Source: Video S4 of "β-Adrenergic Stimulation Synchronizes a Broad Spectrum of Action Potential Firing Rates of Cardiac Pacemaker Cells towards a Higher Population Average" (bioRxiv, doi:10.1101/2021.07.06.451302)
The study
The authors enzymatically isolate single sinoatrial node cells from the hearts of male guinea pigs and image calcium in spontaneously beating cells, whatever their basal rate, before and during β-adrenergic receptor stimulation.

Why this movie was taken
It is the stimulated half of a before/during pair of example recordings; Video S3 is the control half. Each cell was recorded in the basal state and again about 5 min after the onset of 1 µM isoproterenol, a β-adrenergic agonist. One cell is shown in a single greyscale panel, loaded with the calcium dye Fluo-4 (brighter when cytosolic calcium rises). The authors use the interval between whole-cell calcium rises as a measure of action potential cycle length. Wide-field camera, 63x oil lens, 35 °C, 100 frames per second; 351 frames, about 3.5 s. No clock or scale bar is printed in the frames shown.

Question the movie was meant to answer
How does calcium in this cell behave over time during isoproterenol, and what is its cycle length compared with the control recording?

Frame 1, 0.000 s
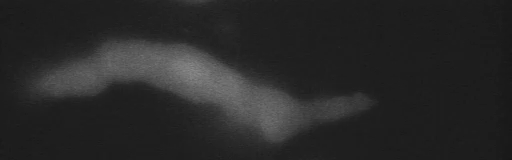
This is a single sinoatrial node pacemaker cell, a long, bent spindle with tapering ends, which can beat without input from neighbours or nerves. In cells of this type, inward currents such as the funny current, together with sodium-calcium exchange, slowly depolarise the membrane between beats. Ryanodine receptors on the sarcoplasmic reticulum add to this by releasing small local puffs of calcium, which the exchanger removes while carrying inward current. At threshold, L-type channels open and calcium rises throughout the cell; SERCA and the exchanger then clear it. Isoproterenol raises cAMP and PKA activity, which is known to enhance the funny and L-type currents, speed SERCA pumping and promote local release. The recording therefore tests whether release and the whole-cell rises come sooner after about 5 min of drug.

Here Fluo-4 reports a modest, diffuse calcium signal along the whole cell, with no discrete release site. The cell is probably between whole-cell rises, or late in a decay, but one frame cannot separate these. The brighter middle probably reflects greater cell thickness or dye in the nuclear region, since wide-field imaging sums light through depth. Cycle length needs successive rises, and comparison with control needs Video S3.

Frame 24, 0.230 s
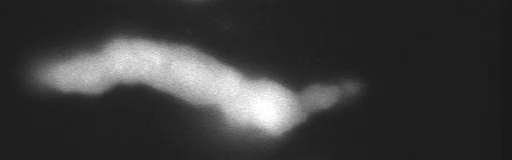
The cell fires its first beat of the recording. Fluo-4 keeps falling slightly until about 0.12 s, so the opening frame caught the tail of an earlier decay. During that tail a small spot on the concave margin, toward the end opposite the thin process, brightens by about 10% at 0.05-0.06 s and fades. This is probably a local ryanodine receptor release beneath the membrane. It ends well before the upstroke, so it does not visibly spread into the beat, though sodium-calcium exchange could still turn it into a little depolarising current.

Calcium then rises along the whole cell from 0.13 s, too synchronously for a slow wave from one end. This fits an action potential opening L-type channels, whose calcium entry triggers ryanodine receptors throughout the cell. The margins lead the core by about 0.01 s, suggesting that calcium rises first beneath the membrane.

The signal peaks near 0.17-0.18 s, where detector saturation hides its true height, and is already falling at 0.23 s. The bulge beside the thin process stays brightest, perhaps from slower clearance, a nucleus or thickening during contraction. The process shortens as its tip pulls inward, so calcium is also activating myofilaments.

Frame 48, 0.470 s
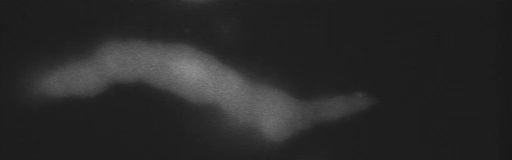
The cell clears the calcium from its first beat and relaxes. Most of the fall is over by about 0.31 s, followed by a much slower tail, as expected when SERCA and sodium-calcium exchange empty the cytosol. Fast SERCA uptake would fit isoproterenol, but that needs the control decay. The thin process has nearly re-extended by 0.27 s, so the myofilaments let go as calcium drops.

An oval region in the mid-cell stays brighter as its surroundings dim and is still distinct at 0.47 s. It is probably the nucleus, where calcium leaves slowly by diffusion through the envelope. The bulge loses its brightness quickly, so its earlier glow was more likely late filling or contraction thickening than a nucleus.

No second beat has begun, so the cycle exceeds about 0.34 s from the first upstroke. The membrane is presumably in diastolic depolarisation. A faint point near the process tip at 0.47 s could be local release, but one frame cannot separate it from noise or a fixed dye-rich structure.

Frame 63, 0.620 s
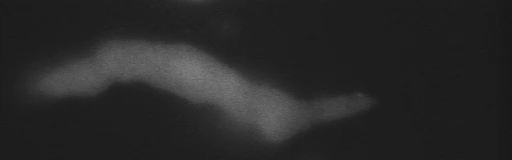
The cell stays in diastole, removing the last of the first beat's calcium, but its sarcoplasmic reticulum is not silent. At 0.56-0.57 s a small spot on the concave mid-cell margin brightens by about 8% and fades within about 0.02 s. This is probably a local ryanodine receptor release, which sodium-calcium exchange could turn into a little depolarising current. Such submembrane diastolic releases are known in guinea pig sinoatrial cells [PMC5612473]. No whole-cell rise follows at once, so this release alone did not start a beat.

Elsewhere Fluo-4 dims only slightly along the whole length, and the process does not move, so the myofilaments stay relaxed. The slow tail probably reflects cytosolic calcium nearing rest, where the exchanger and SERCA have less to remove, plus calcium coming off buffers.

The presumed nucleus fades gradually, and its lag still fits slow exchange through the envelope. The point near the process tip holds its place, unlike the marginal spot, which argues against noise or a brief release and favours a fixed dye-rich structure. The cycle now exceeds about 0.49 s.

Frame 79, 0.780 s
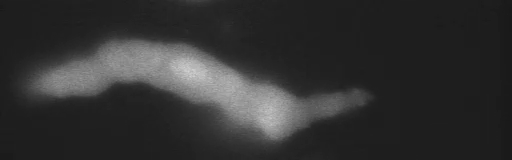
The cell fires its second beat, giving the first measure of cycle length. Fluo-4 has begun to rise along the whole cell by 0.65 s, against 0.13 s for the first beat, so the cycle is about 0.52 s, or 116 beats per minute. At 0.63-0.64 s, just before the rise, a spot in the body near its junction with the bulge brightens by about 9%. This is probably a late diastolic ryanodine receptor release; it leads by only 0.01-0.02 s, so it may have helped bring the membrane to threshold or may be the first place the beat's own calcium appears. The concave mid-cell margin, where a release was seen earlier in this diastole, is brightest once the whole cell is rising.

The margins again lead the core by about 0.01 s, and they do so along the body, not only beside the oval, which supports early calcium beneath the membrane. The mid-cell oval lags behind its surroundings at 0.67 s and outlasts them at 0.78 s, strengthening its identity as a nucleus filling and emptying by diffusion.

Calcium peaks near 0.69-0.70 s, and the process shortens just after the upstroke, then has mostly re-extended by 0.78 s. The bulge is still bright then, so contraction thickening alone does not explain it; slower local clearance may contribute.

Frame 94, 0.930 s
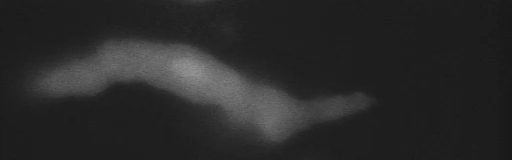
The cell finishes clearing its second beat's calcium and returns to diastole. Fluo-4 falls steeply until about 0.83 s, then only creeps down to 0.93 s. This break comes about 0.18 s after the upstroke, much as in the first beat, so SERCA and sodium-calcium exchange are probably removing each load at a similar rate. Whether isoproterenol has sped up that removal still depends on the control decay.

The bulge loses its excess brightness by about 0.86 s, while the mid-cell oval remains distinct at 0.93 s. The bulge's short delay fits modestly slower local clearance, whereas the oval's longer one again fits a nucleus emptying across its envelope. The process extends barely further, so the myofilaments were nearly relaxed by 0.78 s.

No local release stands out this early in diastole, though wide-field blur could hide weak events. The membrane is presumably depolarising again; if the first cycle of about 0.52 s repeats, the third upstroke should come near 1.17 s.

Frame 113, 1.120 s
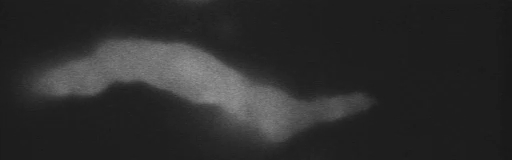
The cell ends diastole and begins its third whole-cell calcium rise. Fluo-4 creeps down until about 1.06 s. At 1.07-1.08 s a spot on the concave mid-cell margin, toward the bulge, brightens by about 8% and fades by 1.10 s, close to where a release appeared in the diastole before the second beat. Recurrence at one margin favours a fixed cluster of ryanodine receptors that releases spontaneously late in diastole. The release comes about 0.04 s before the upstroke and dies away first, so it does not grow into the beat, but its calcium could drive inward sodium-calcium exchange current toward threshold.

By 1.12 s Fluo-4 brightens along the whole cell, probably the foot of an action potential-triggered rise. It comes about 0.47 s after the second, so this cycle is some 0.05 s shorter than the first. The process has not yet shortened, as expected if calcium rises before the myofilaments respond.

At 1.12 s the same margin is brighter again, with weaker patches near the opposite end and in the process. The presumed nucleus fades through diastole, then loses contrast as the surrounding cytosol brightens first, again fitting delayed filling.

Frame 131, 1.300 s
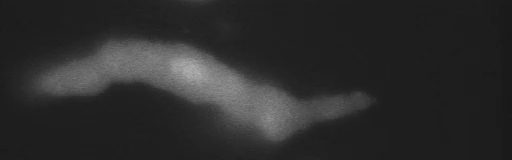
The cell completes its third beat and clears most of the calcium by 1.30 s. Fluo-4 climbs from the foot at 1.12 s to a saturated peak near 1.17-1.18 s. Upstrokes from 0.13, 0.65 and 1.12 s give cycles of about 0.52 and 0.47 s, averaging just under 0.50 s (about 121 beats per minute), so the pacing varies from beat to beat. The thin process is shortened at 1.18-1.21 s, after calcium rises, and has re-extended by 1.27 s.

The cell does not fill uniformly. At 1.15 s the bulge lags the adjoining mid-cell, then remains brightest at 1.21 s, so late filling probably contributes to its prolonged signal, not just the slower clearance I suggested. It may have sparse release sites, activate later, or contain a second nucleus. The thin process dims early, perhaps because its large surface relative to volume favours extrusion by sodium-calcium exchange, although its inward pull also changes its brightness. The mid-cell oval is slightly dimmer than the adjoining mid-cell at 1.15 s but brightest at 1.30 s, again fitting a nucleus.

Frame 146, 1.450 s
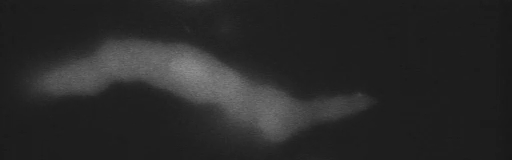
The cell is back in diastole after its third beat, clearing the remaining calcium while the membrane presumably depolarises toward threshold. Fluo-4 still drops noticeably until about 1.35 s, then only creeps down to 1.45 s. The same fast-then-slow shape followed the first two beats, which suggests that SERCA and sodium-calcium exchange meet a similar load each cycle. The thin process stays extended, so the myofilaments remain relaxed.

The bulge loses its small bright area by about 1.35 s, while the mid-cell oval fades slowly and is still faintly distinct at 1.45 s. This weakens my suggestion of a second nucleus in the bulge, which should empty about as slowly as the first; late local filling remains more likely.

At 1.44-1.45 s the concave mid-cell margin brightens briefly by about 7%, slightly nearer the mid-cell than the earlier spots. This is probably another local ryanodine receptor release, about 0.32 s after the last upstroke and so earlier in diastole than the previous ones. No beat follows at once, so the membrane was probably still too far from threshold. If the rhythm holds, the fourth upstroke should come near 1.6 s.

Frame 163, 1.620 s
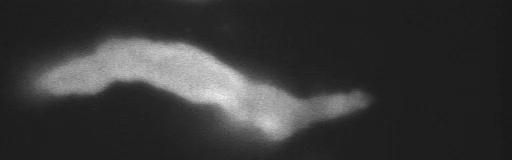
The cell fires its fourth beat, about 0.48 s after the third. Through late diastole Fluo-4 creeps down and is nearly level by 1.56-1.59 s, while the presumed nucleus fades into its surroundings. At 1.59 s the concave mid-cell margin brightens by about 7% while the rest of the cell is still level, and the whole-cell rise begins at 1.60 s. With a lead of only about 0.01 s, this spot may be a last diastolic release that helps reach threshold, or simply the first site recruited by the action potential.

By 1.62 s calcium is high along the whole cell. A rise this fast and widespread, within about 0.03 s, again fits an action potential triggering ryanodine receptors throughout. The same margin is brightest during this upstroke, joined by the outer corner of the bulge and patches in the process, which favours fixed sites of dense or tightly coupled release. The bulge's bright corner means my earlier suggestion that the whole bulge fills late was too broad; only its inner part lags here. The process has barely begun to shorten, as contraction follows calcium.

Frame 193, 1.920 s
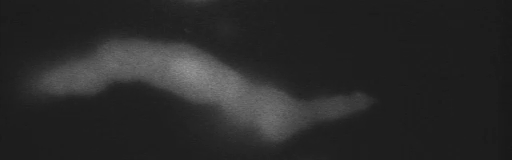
The cell peaks in its fourth beat and returns to diastole. Fluo-4 saturates through the mid-cell and bulge near 1.67 s, about 0.49 s after the third peak, so the rhythm remains close to 120 beats per minute. Most of the calcium is gone by 1.77 s and only a slow decline follows, as in earlier beats, suggesting that SERCA and sodium-calcium exchange restore a similar resting state each cycle. The process is shortened at 1.67-1.72 s and extended again by 1.77 s, so relaxation tracks calcium removal.

The bulge's interior, which lagged at 1.62 s, is the brightest region at 1.72 s but loses most of that excess within 0.05 s. This supports late local filling there, perhaps plus contraction thickening. The presumed nucleus instead stands out from 1.77 s and is still faintly distinct at 1.92 s, consistent with slow emptying across its envelope.

No local release stands out as the membrane presumably depolarises; the next upstroke should come near 2.1 s.

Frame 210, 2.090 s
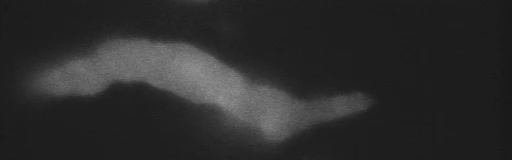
The cell ends its fourth diastole and starts its fifth whole-cell calcium rise, and here a local release clearly comes first. Fluo-4 creeps down to about 2.03 s and is nearly level at 2.06 s, while the presumed nucleus slowly loses contrast. At 2.07-2.08 s a small spot on the concave mid-cell margin brightens by about 12% while the rest of the cell stays level. By 2.09 s the whole cell has brightened modestly, the process included.

The spot leads by about 0.02 s and is still growing when the beat begins, so it is probably a late diastolic ryanodine receptor release. It could drive inward sodium-calcium exchange current and help bring the membrane to threshold, although without a voltage record its contribution is not shown. The patch stays bright as the whole-cell rise begins, which favours one fixed, strongly releasing site that is active both before and during the action potential.

This foot closely resembles the third beat's at 1.12 s, so two cycles took about 0.97 s, or roughly 0.485 s each, about 124 beats per minute. The process has not shortened, as calcium has only begun to reach the myofilaments.

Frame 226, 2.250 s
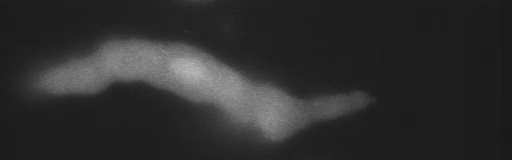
The cell completes its fifth beat and clears most of the calcium within about 0.11 s of the peak. Fluo-4 saturates in the mid-cell near 2.14 s; counted from the first peak near 0.19 s, four cycles average about 0.49 s, or roughly 123 beats per minute. The rhythm is therefore steady, though Video S3 is still needed for the comparison. The process is shortest near 2.17 s, after calcium peaks, and has re-extended by 2.22 s as SERCA and sodium-calcium exchange probably empty the cytosol.

The mid-cell oval gives its clearest evidence yet of being a nucleus: at 2.12 s it is dimmer than the cytosol around it, and by 2.22-2.25 s the same oval is the brightest region. Calcium thus enters and leaves it late, probably by diffusion through the envelope.

The bulge's outer corner brightens early, but its interior lags at 2.12 s and is brightest at 2.17 s, as in beat four. That repeat favours a fixed regional delay, perhaps from sparser or less tightly coupled release sites.

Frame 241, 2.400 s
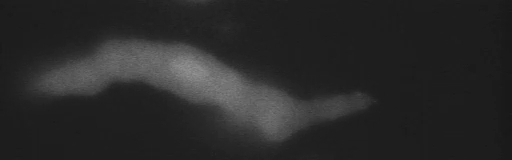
The cell settles into its fifth diastole, removing the last of the beat's calcium while the membrane presumably depolarises toward threshold. Fluo-4 still falls appreciably until about 2.30 s, then only creeps down to 2.40 s. This fast-then-slow shape has now followed all five beats, which suggests that SERCA and sodium-calcium exchange return the cytosol to a similar level each cycle. Such repeatable clearance does not show that isoproterenol has sped it up.

The bulge's outer corner loses its slight excess by about 2.30 s, whereas the presumed nucleus fades gradually and is still distinct at 2.40 s, as in earlier diastoles. The process stays extended, so the myofilaments remain relaxed.

The concave mid-cell margin brightens briefly again, by about 6-7% at 2.39-2.40 s. This is probably another local ryanodine receptor release at the cell's most active site. It comes only about 0.30 s after the upstroke, so at least some of this site's store has already recovered enough to release. At the current rhythm, the sixth rise should begin near 2.58 s.

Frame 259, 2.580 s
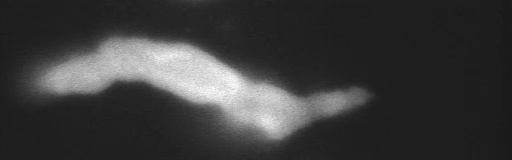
The cell fires its sixth beat early, after the strongest local releases so far. On the concave mid-cell margin toward the bulge, a spot brightens by about 10% at 2.48-2.50 s, subsides, then returns at 2.52-2.54 s as a broader patch reaching into the neighbouring cytosol. Meanwhile the whole-cell Fluo-4 signal stops falling from about 2.50 s, a late diastolic plateau to which these releases contribute. The whole-cell rise begins at 2.55 s and is steep by 2.58 s.

This cycle lasts about 0.46 s, or 130 beats per minute, the shortest yet. Strong early release before a short cycle fits sodium-calcium exchange current hastening diastolic depolarisation. In rabbit sinoatrial cells, beat-to-beat release timing is known to track cycle length [PMC3695077]. A single such cycle without a voltage record cannot prove the link. The patch spreads only locally before the synchronous rise, so an action potential still best explains filling of the whole cell.

At 2.58 s brighter cytosol rims a dimmer core that extends beyond the mid-cell oval toward the bulge, so late-filling deep cytosol contributes as well as the nucleus. The bulge's outer corner leads its interior. The process has barely shortened, since contraction follows calcium.

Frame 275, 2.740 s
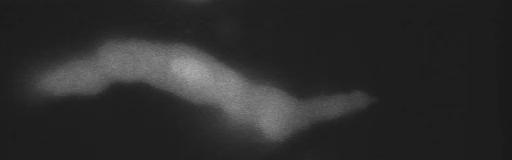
The cell completes its sixth beat and clears most of the calcium by about 2.71 s. Fluo-4 saturates in the mid-cell and bulge near 2.61-2.63 s, yet this is the weakest rise so far, about 13% smaller than the first. A short diastole and the releases before this beat may have left less calcium in the sarcoplasmic reticulum, but that is a guess. Counted from the first upstroke, five cycles average about 0.485 s, or roughly 124 beats per minute, with individual cycles from 0.46 to 0.52 s. The process is shortened at 2.61-2.66 s and mostly extended again by 2.69 s, as SERCA and sodium-calcium exchange probably lower calcium at the myofilaments.

Clearance is uneven: the thin process and the body toward the opposite end dim first, while the bulge's interior is brightest at 2.66 s and loses most of that excess by 2.71 s. This fits late local filling in the bulge, with faster extrusion from thin parts of the cell possible.

The presumed nucleus stands out from 2.69 s, still holding calcium at 2.74 s.

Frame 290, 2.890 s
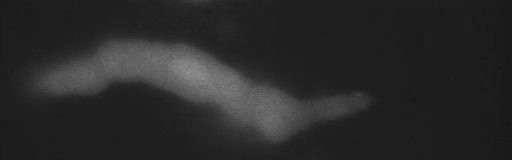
The cell is in its sixth diastole, removing the last of the beat's calcium while the membrane presumably depolarises toward threshold. Fluo-4 falls a little further along the whole cell until about 2.79-2.82 s, then barely changes to 2.89 s. This slow tail again suggests that SERCA and sodium-calcium exchange have little left to remove. The process stays extended, so the myofilaments remain relaxed.

The presumed nucleus dims gradually and its edge softens, but it is still faintly distinct at 2.89 s, long after the bulge has evened out. That repeats the slow emptying expected across a nuclear envelope.

The concave mid-cell margin shows no local release, and the faint point near the process tip reappears where it was in the first diastole, supporting a fixed dye-rich structure. Weak or out-of-focus release remains possible. If the rhythm of about 0.485 s holds, the seventh rise should begin near 3.04 s.

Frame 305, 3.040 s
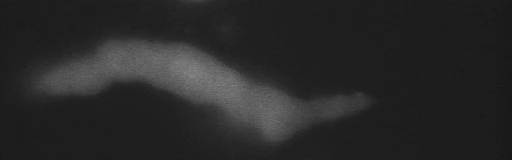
The cell is at the end of its sixth diastole and close to threshold, but no clear seventh rise has begun. Fluo-4 creeps down to about 2.99 s and then changes very little to 3.04 s. Calcium removal by SERCA and sodium-calcium exchange is probably now nearly balanced by leak and entry.

The upstroke I expected near 3.04 s is not evident. The sixth rise began at 2.55 s, so this cycle has already reached about 0.49 s, longer than the one before it.

The concave mid-cell margin stays quiet even this late. In the previous diastole it was already releasing about 0.39 s after the upstroke, and the beat came early. Less local release would mean less inward exchanger current and so slower depolarisation, which could explain the wait, although weak or out-of-focus events may be missed and the membrane currents themselves could vary. The store may also be refilling after the previous bout of release, but nothing here measures it.

The presumed nucleus has almost blended into the cytosol by 3.04 s, completing its slow emptying. The process stays extended.

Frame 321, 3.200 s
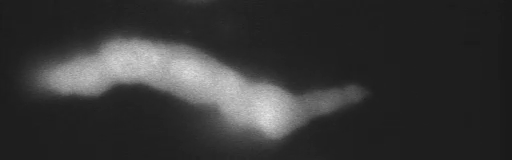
The cell fires its seventh beat, a little later than I predicted. Fluo-4 lifts slightly at 3.07 s, is high along the whole cell by 3.09 s, saturates in the mid-cell and bulge near 3.12-3.15 s, and is falling by 3.17 s. This cycle lasts about 0.52 s, clearly longer than the 0.46 s before it but the same as the first, so it is beat-to-beat variation rather than evidence of slowing. Six cycles average about 0.49 s, or roughly 122 beats per minute.

No local release was resolved before this beat, in contrast to the strong releases before the short sixth cycle. That fits local release adding to the depolarising current, but also shows that the cell can reach threshold without any release large enough to see, presumably through membrane currents. The concave mid-cell margin and the bulge's outer corner still brighten most at 3.08-3.09 s, so these sites also respond strongly to the action potential.

The bulge's interior lags, then stays brightest to 3.20 s, while the mid-cell oval re-emerges as surrounding cytosol clears. The process shortens by 3.12-3.17 s and has re-extended about halfway by 3.20 s, so relaxation again accompanies calcium removal.

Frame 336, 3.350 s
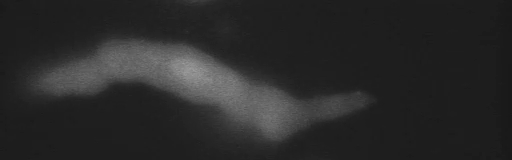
The cell clears its seventh calcium rise and returns to diastole. Fluo-4 falls steeply until about 3.25 s, then more gently, and only creeps down after about 3.28-3.30 s. The slow tail begins roughly 0.2 s after the upstroke, as in earlier beats. This rise is nevertheless the broadest of the seven, lasting about 0.12-0.13 s at half height against about 0.11 s before, and it then falls quickly. The longer diastole may have let the sarcoplasmic reticulum refill more, so that release lasted longer; saturation in the thick mid-cell limits that reading, although unsaturated parts of the cell show the same broadening. The process finishes extending by about 3.22-3.25 s, so the myofilaments relax during the fast phase of removal.

The bulge's interior loses most of its excess by 3.25 s, whereas the presumed nucleus is most distinct near 3.25-3.28 s and still faintly bright at 3.35 s. Brief late filling in the bulge and slow nuclear emptying thus recur.

No local release stands out this early in diastole. At about 0.49 s per cycle, the eighth rise would come near 3.55 s, probably just after the recording ends.

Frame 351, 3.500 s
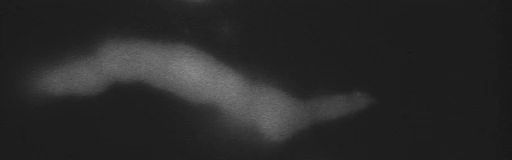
The cell ends the recording late in its seventh diastole, with the membrane presumably still depolarising toward threshold. Fluo-4 is still creeping down slowly at 3.50 s, as at the same stage of earlier cycles, so SERCA and sodium-calcium exchange still slightly outpace calcium entry and leak. The presumed nucleus fades steadily and has nearly blended into the cytosol by 3.50 s. The process stays extended. At 3.46-3.47 s the concave mid-cell margin brightens faintly, by about 6%, at the site of earlier releases; this is near the limit of detection, so it is only a possible release.

No eighth rise has begun about 0.43 s after the seventh, which is shorter than any cycle seen here and so says nothing about rate.

During isoproterenol, then, this cell produced seven synchronous calcium rises at about 0.49 s per cycle, or roughly 122 beats per minute, with cycles of 0.46-0.52 s and small releases at the cell margin before most beats. The same cell in the control recording averaged about 0.47 s (0.44-0.49 s), so the drug did not shorten its cycle in these recordings.

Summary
This isolated sinoatrial node cell paces itself. Its membrane presumably depolarises through funny and sodium-calcium exchange currents, and each action potential then triggers ryanodine receptor release throughout the cell. Fluo-4 shows seven whole-cell calcium rises, starting near 0.13, 0.65, 1.12, 1.60, 2.09, 2.55 and 3.07 s. Each fills the cell within a few hundredths of a second, margins about 0.01 s before the core, too synchronously for a slow end-to-end wave. Most of the calcium is gone about 0.2 s after the upstroke, probably through SERCA and sodium-calcium exchange, and a slow diastolic tail follows. Small brief releases of about 6-12% break into diastole, mostly on the concave mid-cell margin (0.56, 1.07, 1.44, 1.59, 2.07-2.08, 2.39, 2.48-2.54 s), and none was resolved before the seventh beat. The thin process shortens just after each rise and re-extends as calcium falls, so the myofilaments follow calcium. A mid-cell oval, probably the nucleus, stays bright late (0.93, 1.92, 2.74 s) and fades before the next beat. The recording ends in diastole at 3.50 s, with resting Fluo-4 close to its earlier level.

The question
During isoproterenol the cell alternates brief whole-cell rises with diastoles that contain small local releases. Six cycles span about 2.95 s, averaging 0.49 s, or roughly 122 beats per minute; they run 0.52, 0.47, 0.48, 0.49, 0.46 and 0.52 s, with no trend. The control recording of the same cell averages about 0.47 s (0.44-0.49 s, 127 beats per minute). The cycle was therefore not shortened: it is about 4% longer with overlapping values, which six cycles from each condition cannot separate from no change. Guinea pig sinoatrial cells as a group shorten their cycle in isoproterenol [PMC5612473], so this cell did not show the usual response. The drug may still have acted: in unsaturated parts of the cell the later decay is faster than in control (time constant about 0.05 against 0.08 s), as enhanced SERCA uptake would predict. The rise is also broader at half height, however, so calcium is not removed sooner overall, and one cell with some saturated signal cannot settle this.

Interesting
1. Releases at the concave margin lead some beats by 0.01-0.04 s. The strongest (2.48-2.54 s) precede the shortest cycle, 0.46 s, while none was seen before the last cycle, 0.52 s. Release may hasten the beat through exchanger current, as beat-to-beat work in rabbit cells supports [PMC3695077]. I am confident of the releases, but the link to cycle length rests on a few beats and is not perfect. A similar spot at the matching margin in control suggests a fixed site. Longer recordings with simultaneous voltage, and exchanger or ryanodine receptor block, would test this.

2. The mid-cell oval fills and empties later than the cytosol (2.12, 2.25, 2.74 s). This suggests a nucleus that smooths each beat, perhaps passing beating rate on to calcium-dependent transcription. I am fairly confident it is a nucleus, but the signalling role is a guess. A nuclear stain with confocal line scans, or a nucleus-targeted calcium sensor, would test this.

3. The rises shrink by about 13% from the first to the sixth, then recover and broaden at the seventh, after the long quiet diastole. There is no alternation between beats. Sarcoplasmic reticulum load may run down with short diastoles and spontaneous release, then refill. Confidence is low, because saturation clips the thick mid-cell, although unsaturated regions agree. Unsaturated recordings with caffeine tests of store load would check it.

